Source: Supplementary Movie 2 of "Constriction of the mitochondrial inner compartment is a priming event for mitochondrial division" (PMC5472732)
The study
The authors film mitochondria in living cultured rat cortical neurons and some cell lines, and test how the inner compartment (matrix) of mitochondria behaves in relation to division and to Drp1, the protein that divides mitochondria from the outer membrane.

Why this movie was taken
It is part of the test of Drp1's role. A cultured cortical neuron (4 days in vitro) was transfected with DsRed-mito, which labels the mitochondrial matrix (shown here in grey), and with DN-Drp1, a GTPase-defective mutant that inhibits endogenous Drp1. It was filmed by inverted widefield fluorescence at 37°C and 5% CO2, one image every 5 s for 10 min; the printed clock runs from 00:00 to 10:00 (min:s). The file holds more frames than this interval implies, so some may be repeated or interpolated. Layout: one overview, with three boxed regions (magenta, cyan, yellow) enlarged in insets of the same colour. No scale bar is visible.

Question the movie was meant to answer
When Drp1 is inhibited, does the shape of the mitochondrial matrix change over time, and if so where, how often and for how long?

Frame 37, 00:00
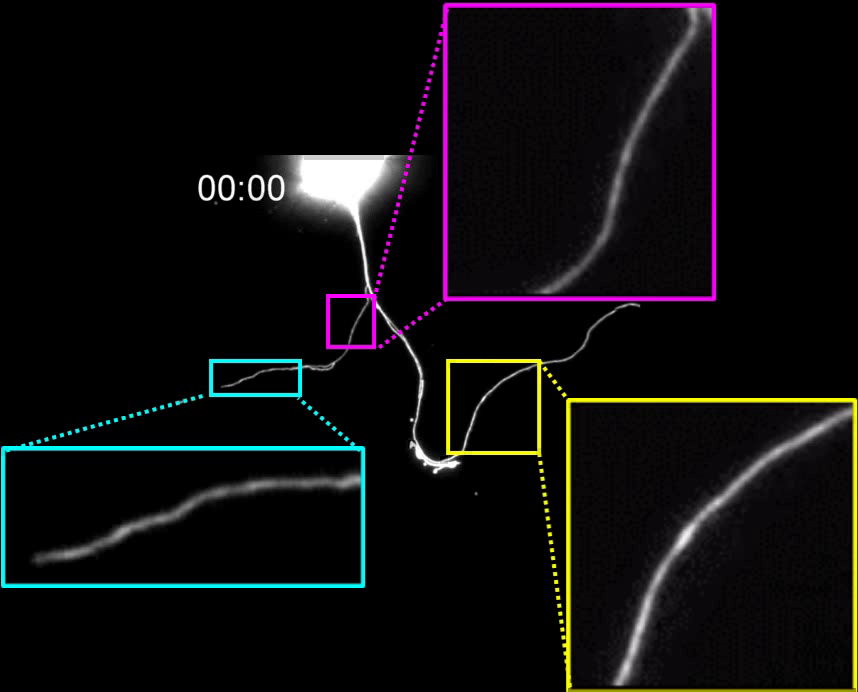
This young cortical neuron holds its mitochondria as very long threads, the state expected when division is blocked while fusion continues. Each mitochondrion has an outer membrane, where Drp1 normally assembles into GTP-driven rings that constrict and cut, and an inner membrane enclosing the matrix. In unmanipulated neurons, fission balances fusion and keeps neurite mitochondria as shorter, separate units that motors can carry and that serve local ATP and calcium needs. Here DN-Drp1 inhibits the endogenous enzyme, and DsRed-mito reports only the matrix, so the experiment asks whether the inner compartment can still change shape without working Drp1.

At the start the matrix is drawn out and apparently unbroken: in all three enlarged neurite stretches DsRed-mito runs as a smooth tube of nearly even width, without beads or gaps. One stretch has a slightly brighter segment, perhaps a local swelling or an overlap of two tubules. Just proximal to the thin branch's distal stretch, two strands lie side by side, so some neurites hold more than one mitochondrion or a looped one. Widefield resolution could hide narrow constrictions or end-to-end contacts, so continuity is not proven. The soma and the bright clump at the neurite's bend are too saturated to resolve individual mitochondria.

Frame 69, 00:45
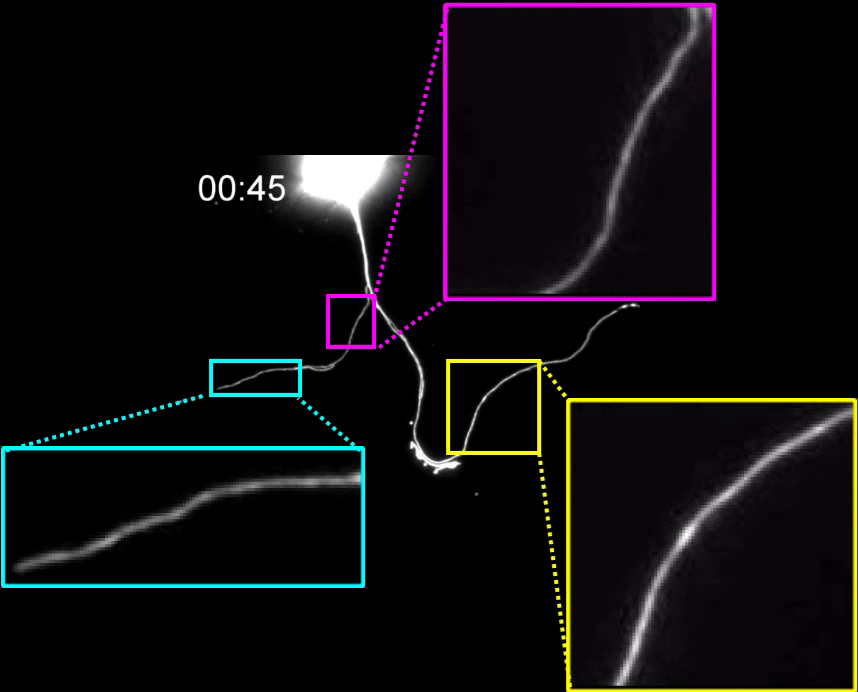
The mitochondrion in the thin branch is still moving even though its division is inhibited: its free end slides away from the soma. The tip of the DsRed-mito thread holds still for about 10 s, then advances by about a twentieth of the enlarged stretch by 00:45, while the kinks behind it flatten slightly. Kinesin pulling the tip along microtubules through Miro–TRAK adaptors would fit, since that machinery does not need Drp1. But the thread could also be taking up slack, or the neurite itself may be shifting, and only the matrix is labelled.

The matrix keeps its shape in all three enlarged stretches: a continuous tube with no lasting constriction or bead, so any remodelling without Drp1 activity is not a constant process here. The brighter segment in the long neurite stays in place, which suggests a stable local thickening or overlap rather than a travelling swelling. Beyond these stretches there is one exception. At the far end of the long neurite the matrix thread meets a further piece at a dim, slightly offset join, and that piece gathers two brighter swellings by 00:20 that are still there at 00:45. It is probably a separate mitochondrion whose matrix is already uneven.

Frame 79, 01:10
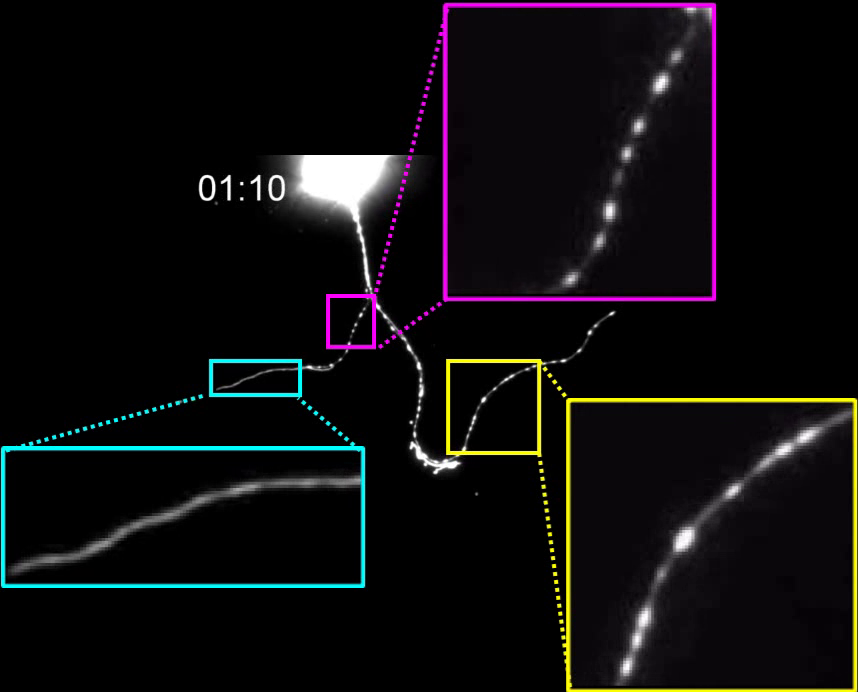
The matrix abruptly gathers into beads although Drp1 is inhibited. It is still tubular at 01:05, but one 5 s interval later DsRed-mito forms bright swellings joined by dim, thin bridges in the proximal thin branch and along the long neurite, from near the soma to its far end. Brighter beads beside dimmer bridges suggest that matrix content is redistributing, and the bridges argue against complete division. The largest bead in the long neurite forms at the earlier bright segment, so a pre-existing thickening may have favoured that site.

Such near-simultaneous onset across two branches fits a shared trigger, perhaps a calcium rise entering mitochondria through the uniporter and altering inner-membrane tension or matrix volume. In other cells calcium influx can set off reversible mitochondrial pearling within seconds, though mechanical force can too (PMC13627768). Residual Drp1 activity could contribute.

Two mitochondria stay out of the bout. The thin branch's distal thread remains smooth, and the transition lies near the paired strands, so beading is probably a per-mitochondrion event. At the long neurite's far end, the piece beyond the join parts from the main thread by 00:55 and leaves the view before 01:10. Two abutting mitochondria separating explains this best, though a division cannot be excluded.

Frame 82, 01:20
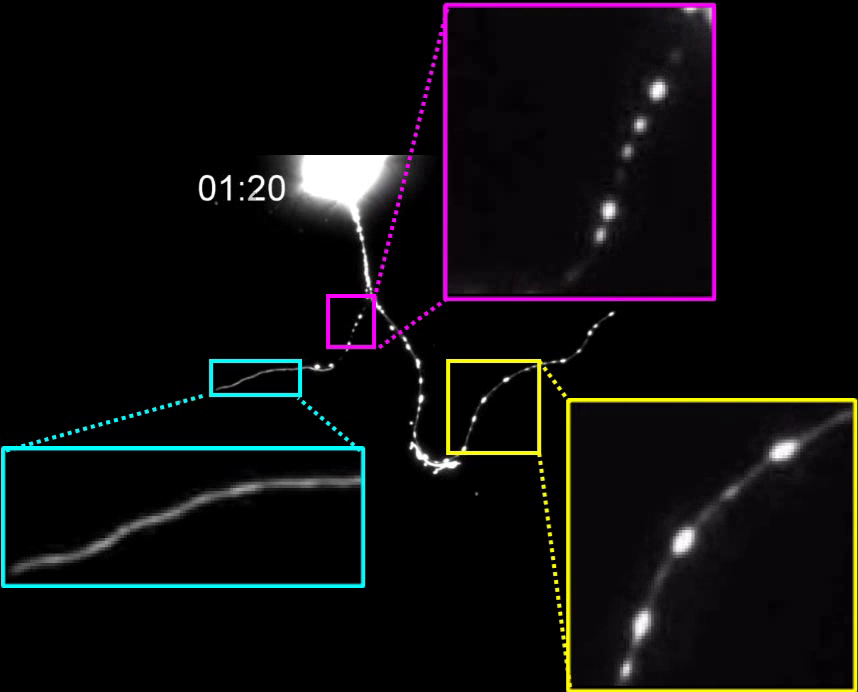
The beaded matrix is coarsening: fewer, larger swellings take up content from smaller ones. In the long neurite, two neighbouring beads merge by 01:15 into a single large bead between their former positions, and the paired beads nearer the neurite's bend also combine, while a small bead dims. Matrix probably flows through the thin bridges there, so these beads look like parts of one compartment rather than division products, although fusion of touching pieces would look similar. Tension or swelling of the inner membrane could drive this, as in pearled membrane tubes where higher pressure in small beads empties them into larger ones; this remains a guess.

In the proximal thin branch, beads at both ends fade and the bridges nearly vanish by 01:20. The matrix there may be pinched almost shut, but without an outer-membrane label, separation cannot be claimed.

Two large beads now sit on one of the paired strands, while the other strand stays slender and runs on into the still-smooth distal thread. That strengthens the case for two separate mitochondria lying side by side. The distal tip has stopped advancing.

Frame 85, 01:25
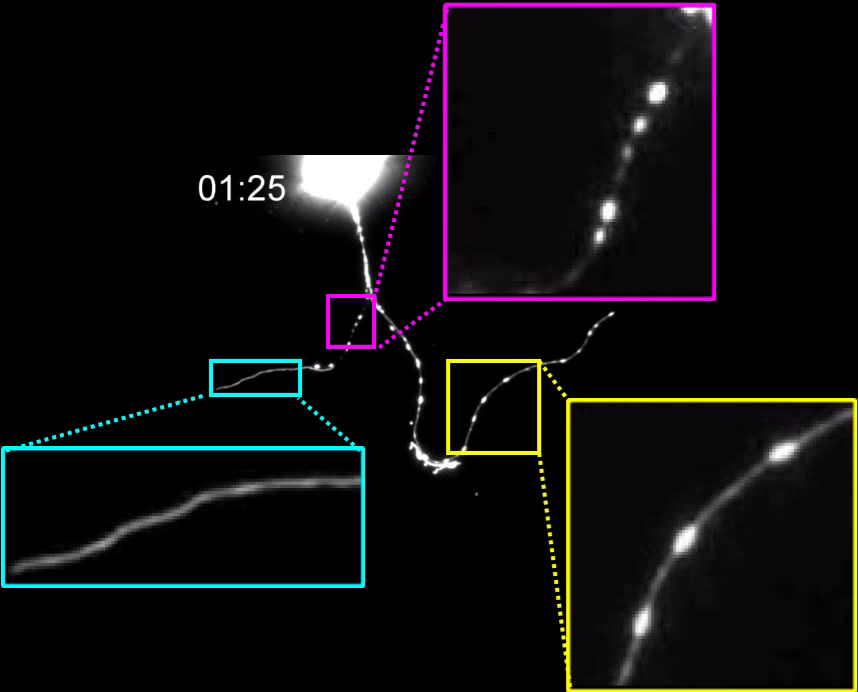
The matrix begins to return to tubular form about 15 s after beading started, so the constriction appears reversible without Drp1 activity. In the long neurite, the bridges brighten by about a fifth while the large beads begin to stretch along the axis and lose a little content. The small bead between two large ones smooths away, and the one nearest the bend spreads into the tube. Matrix content is probably flowing back through bridges that never closed, since division followed by refusion at so many sites within seconds is less likely. Relaxing inner-membrane tension or falling matrix volume could drive this, perhaps as calcium leaves the matrix.

Recovery lags in the proximal thin branch. Its beads remain bright and compact, and in the overview the stretches between them are as dark as at 01:20; the faint bridges in the enlarged view come with a brighter rendering and do not show refilling. The matrix there may still be pinched almost shut. The distal thread stays smooth and its tip still does not advance, consistent with a separate mitochondrion that did not respond.

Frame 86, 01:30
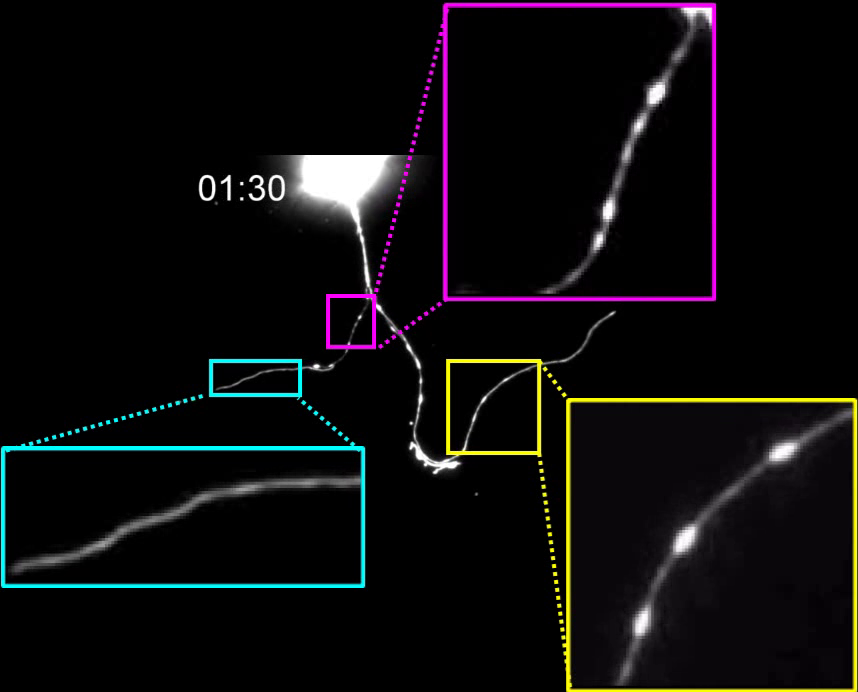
The matrix in the proximal thin branch is now reopening, about 20 s after beading began. In the overview, DsRed-mito partly refills stretches that were almost dark at 01:25, to roughly two fifths of their resting brightness, while the largest bead persists and smaller ones spread where they sit. The enlarged view makes this look more complete because its contrast is stretched at this time point. Such refilling from fixed sites supports matrix flowing back through very narrow bridges rather than fragments fusing, though brief closure remains possible.

The long neurite is further along. In the overview its beads have nearly smoothed out toward the distal end, while elongated remnants persist between the soma and the bend; its enlarged view still shows the 01:25 image. The two branches began beading together but recover several seconds apart, so relaxation is probably set within each mitochondrion even if a shared signal, perhaps calcium or another ion in the matrix, is subsiding in both. The distal thread stays smooth.

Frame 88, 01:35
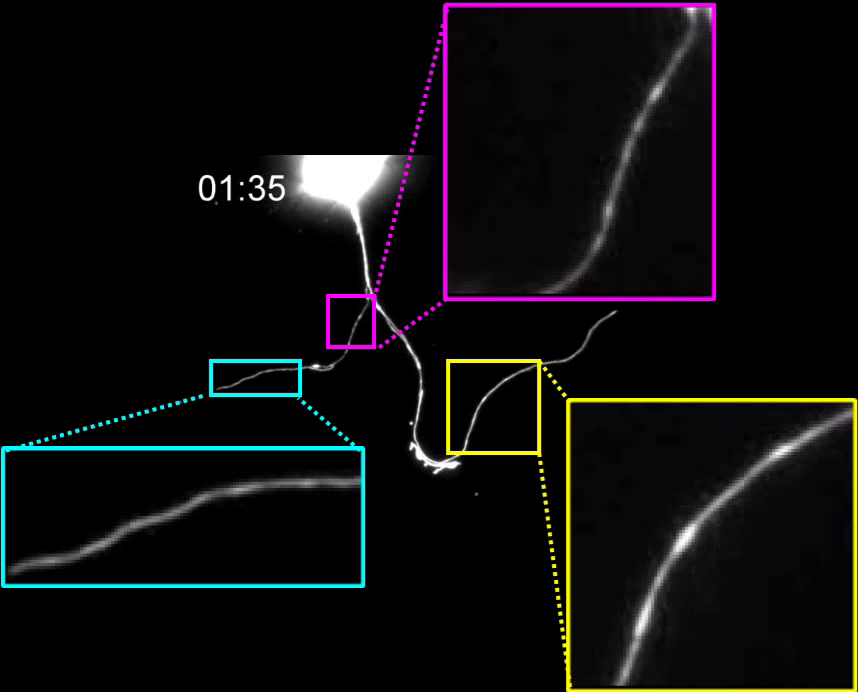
The long neurite's matrix is back to one continuous tube, so there this bout lasted about 25 s and reversed although Drp1 is inhibited. Its beads stretched into slender spindles by 01:30, and by 01:35 the overview shows them gone, with only the old thickening and slight unevenness between soma and bend left. Beads that relax in place, without drifting or pairing up, favour content spreading back through open bridges over fusion of separate pieces.

The proximal thin branch is close behind. DsRed-mito now runs through its former bridges, but thickenings at the bead sites leave it clearly less even than at rest, so it has not fully recovered. Ions and water may still be leaving the matrix there.

Recovery is slowest in the paired-strand region, where one large bead persists beside the distal thread that never beaded while its neighbour fades. Each mitochondrion, or each part of one, appears to recover at its own rate even if a shared signal triggered the beading.

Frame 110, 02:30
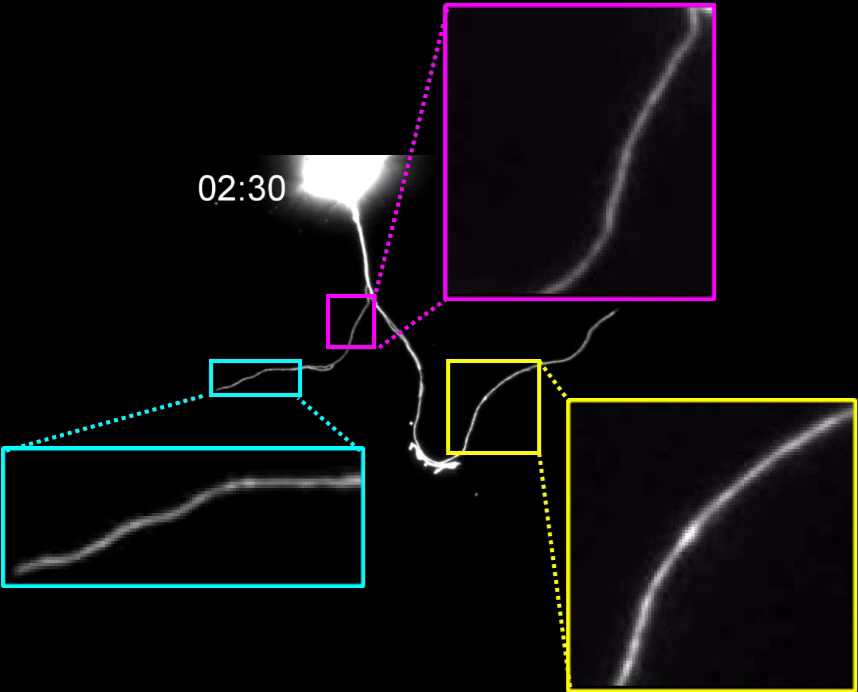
The matrix completes its recovery and then rests as a smooth tube. The long neurite was already even at 01:35, and the thin branch's faint thickenings spread into an even DsRed-mito signal by 01:45, so the bout lasted about 25 s in one branch and 35 s in the other. No new beading follows through 02:30. The lingering bead in the paired-strand region also disperses by about 01:45, and two slender strands lie there again, which supports slower recovery rather than permanent damage.

No lasting gaps or fragments remain along the beaded stretches, as expected if the bridges stayed open, though brief closure cannot be excluded. One focal bright spot stays at the pre-existing thickening, probably a stable local feature such as an overlap rather than unfinished recovery.

The distal thread stays smooth, and its tip holds its position apart from very small wavering.

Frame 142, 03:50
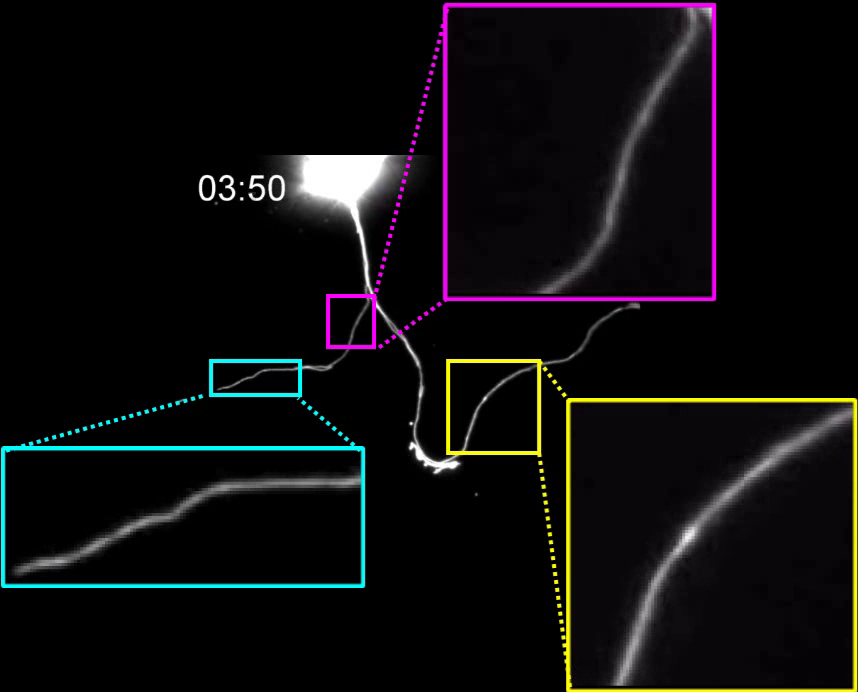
The matrix stays at rest as a smooth tube for another 80 s, so with Drp1 inhibited, beading looks like a brief, infrequent bout rather than a steady oscillation. No lasting beads or gaps reappear in DsRed-mito along any enlarged stretch. Because the thin branch and long neurite look as even as before the bout, that episode left no visible damage. The focal bright spot in the long neurite also stays put, which supports a stable thickening or overlap. A slow loss of focus begins to broaden both branches during this interval, so small changes in width should not be read as swelling.

Movement and matrix shape look separable here. At the far end of the long neurite a second mitochondrion comes in from beyond the view: a faint piece appears at the edge at 02:35, its tip travels toward the soma, and by 02:45 it meets the resting end of the main thread, which does not move. Dynein-driven transport would fit. It could be the piece that left before the bout, but the gap in view prevents identifying it, and contact does not show fusion. The thin branch's distal tip only wavers around one place, and its bends shift slightly, as expected of a flexible tubule under little net pull.

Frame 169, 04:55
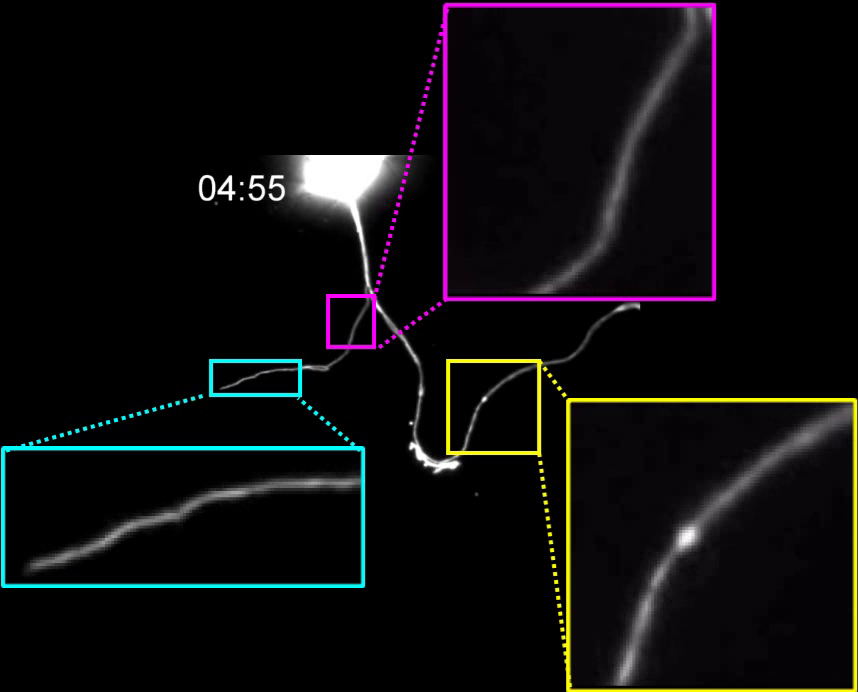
The matrix remains tubular for most of this minute, then one site in the long neurite rounds up again. The pre-existing thickening is a slender, elongated spot through 04:45. By 04:55 it is a compact, brighter bead, and the tube beside it looks slightly dimmer and less even, as if matrix were gathering there. This could be the start of a second, local bout, with the inner membrane yielding first where the tube was already wide. One frame cannot rule out a change of focus or shifting overlap. A purely static thickening or overlap, which I favoured earlier, now fits less well.

The thin branch's matrix does not join in: its proximal stretch and distal thread stay smooth, without gaps. If this is an onset, it lacks the shared timing of the first bout. The distal tip wavers but ends slightly closer to the soma as its bends shift, probably reflecting slack or weak opposing motor forces rather than a matrix change.

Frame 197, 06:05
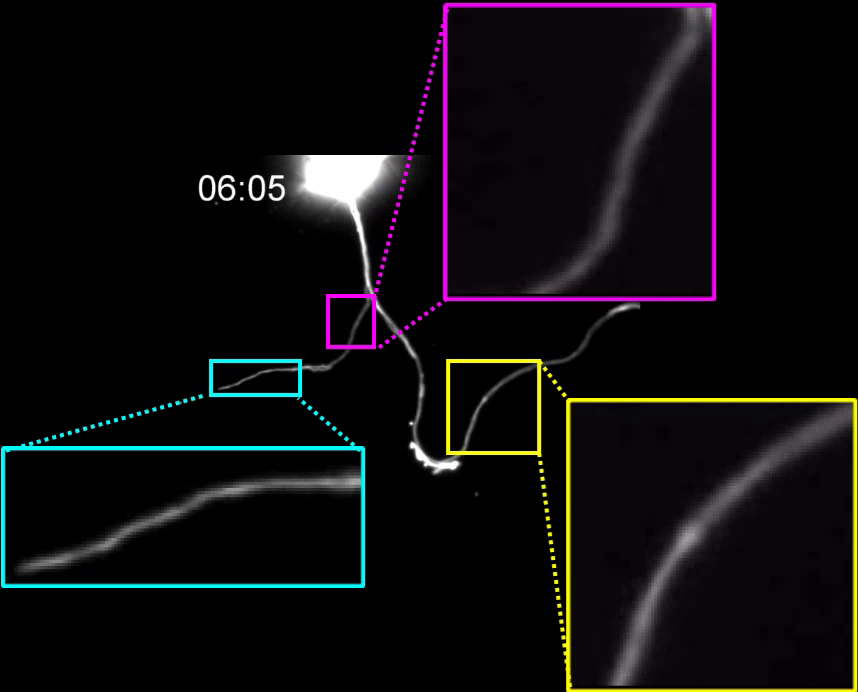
The matrix's second episode stays local and subsides, so with Drp1 inhibited the long neurite's mitochondrion can apparently round up at one site without beading along its length. The bead at the old thickening holds up to about 40% more DsRed-mito than before, peaking at 05:00, and stays compact through 05:25. Within the next 5 s it falls back to its earlier content, so the episode lasts about 30 s. The tube beside it loses matrix while the bead is present and regains it afterwards, as expected if content moves in and out through a tube that never visibly broke, with local inner-membrane tension or volume relaxing.

Both branches broaden steadily through this interval as focus drifts, so the further fading of the spot and the smoother, dimmer tube by 06:05 are probably defocus rather than recovery. The gathering itself started and stopped abruptly while focus drifted slowly, which argues against a focus artefact.

No chain of beads forms in the enlarged stretches. The thin branch stays smooth, suggesting a weaker or more local trigger. Its distal tip moves out, back and out again as the kinks behind it straighten, again without beading.

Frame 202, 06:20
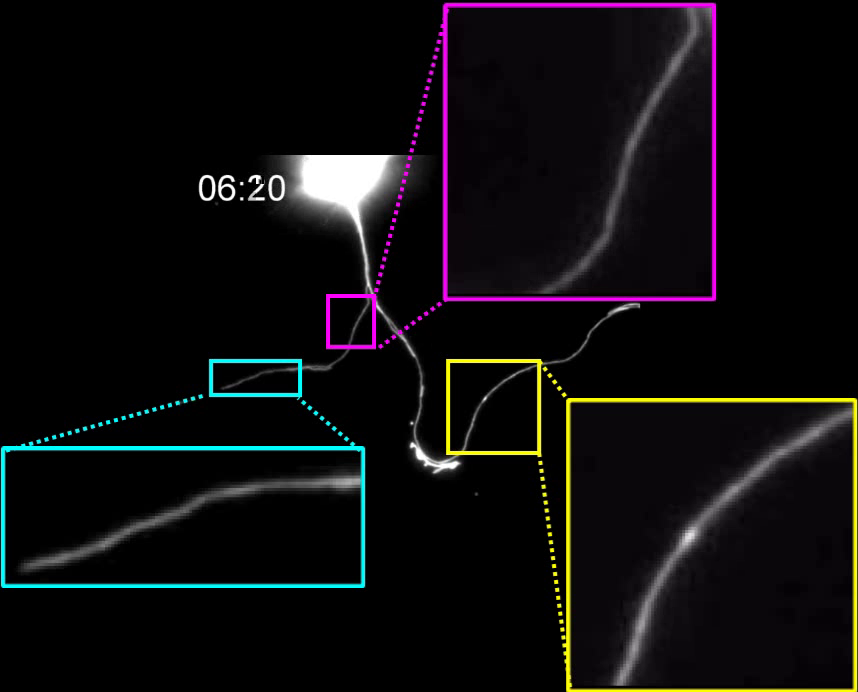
The matrix most likely did not change shape in these 15 s; a focus shift accounts for most of what differs. DsRed-mito sharpens into a thinner tube along the whole proximal thin branch and the long neurite together, while the distal thread softens and, by 06:20, dims to little over half its former brightness in the overview. Opposite changes in neighbouring stretches at one moment are what refocusing on a neuron at several depths would give. A real contraction would be expected to make beads or dim bridges, and none form.

The old thickening in the long neurite regains its bright, compact look as the tube around it sharpens, so the site never fully evened out. A persistent local widening or overlap that rounds up now and then fits best, though a small new gathering of matrix cannot be excluded.

With better focus, the signal at the far end of the long neurite resolves into two close strands. The mitochondrion that arrived there probably now lies alongside the end of the main thread rather than fused to it. The distal thread's tip barely moves.

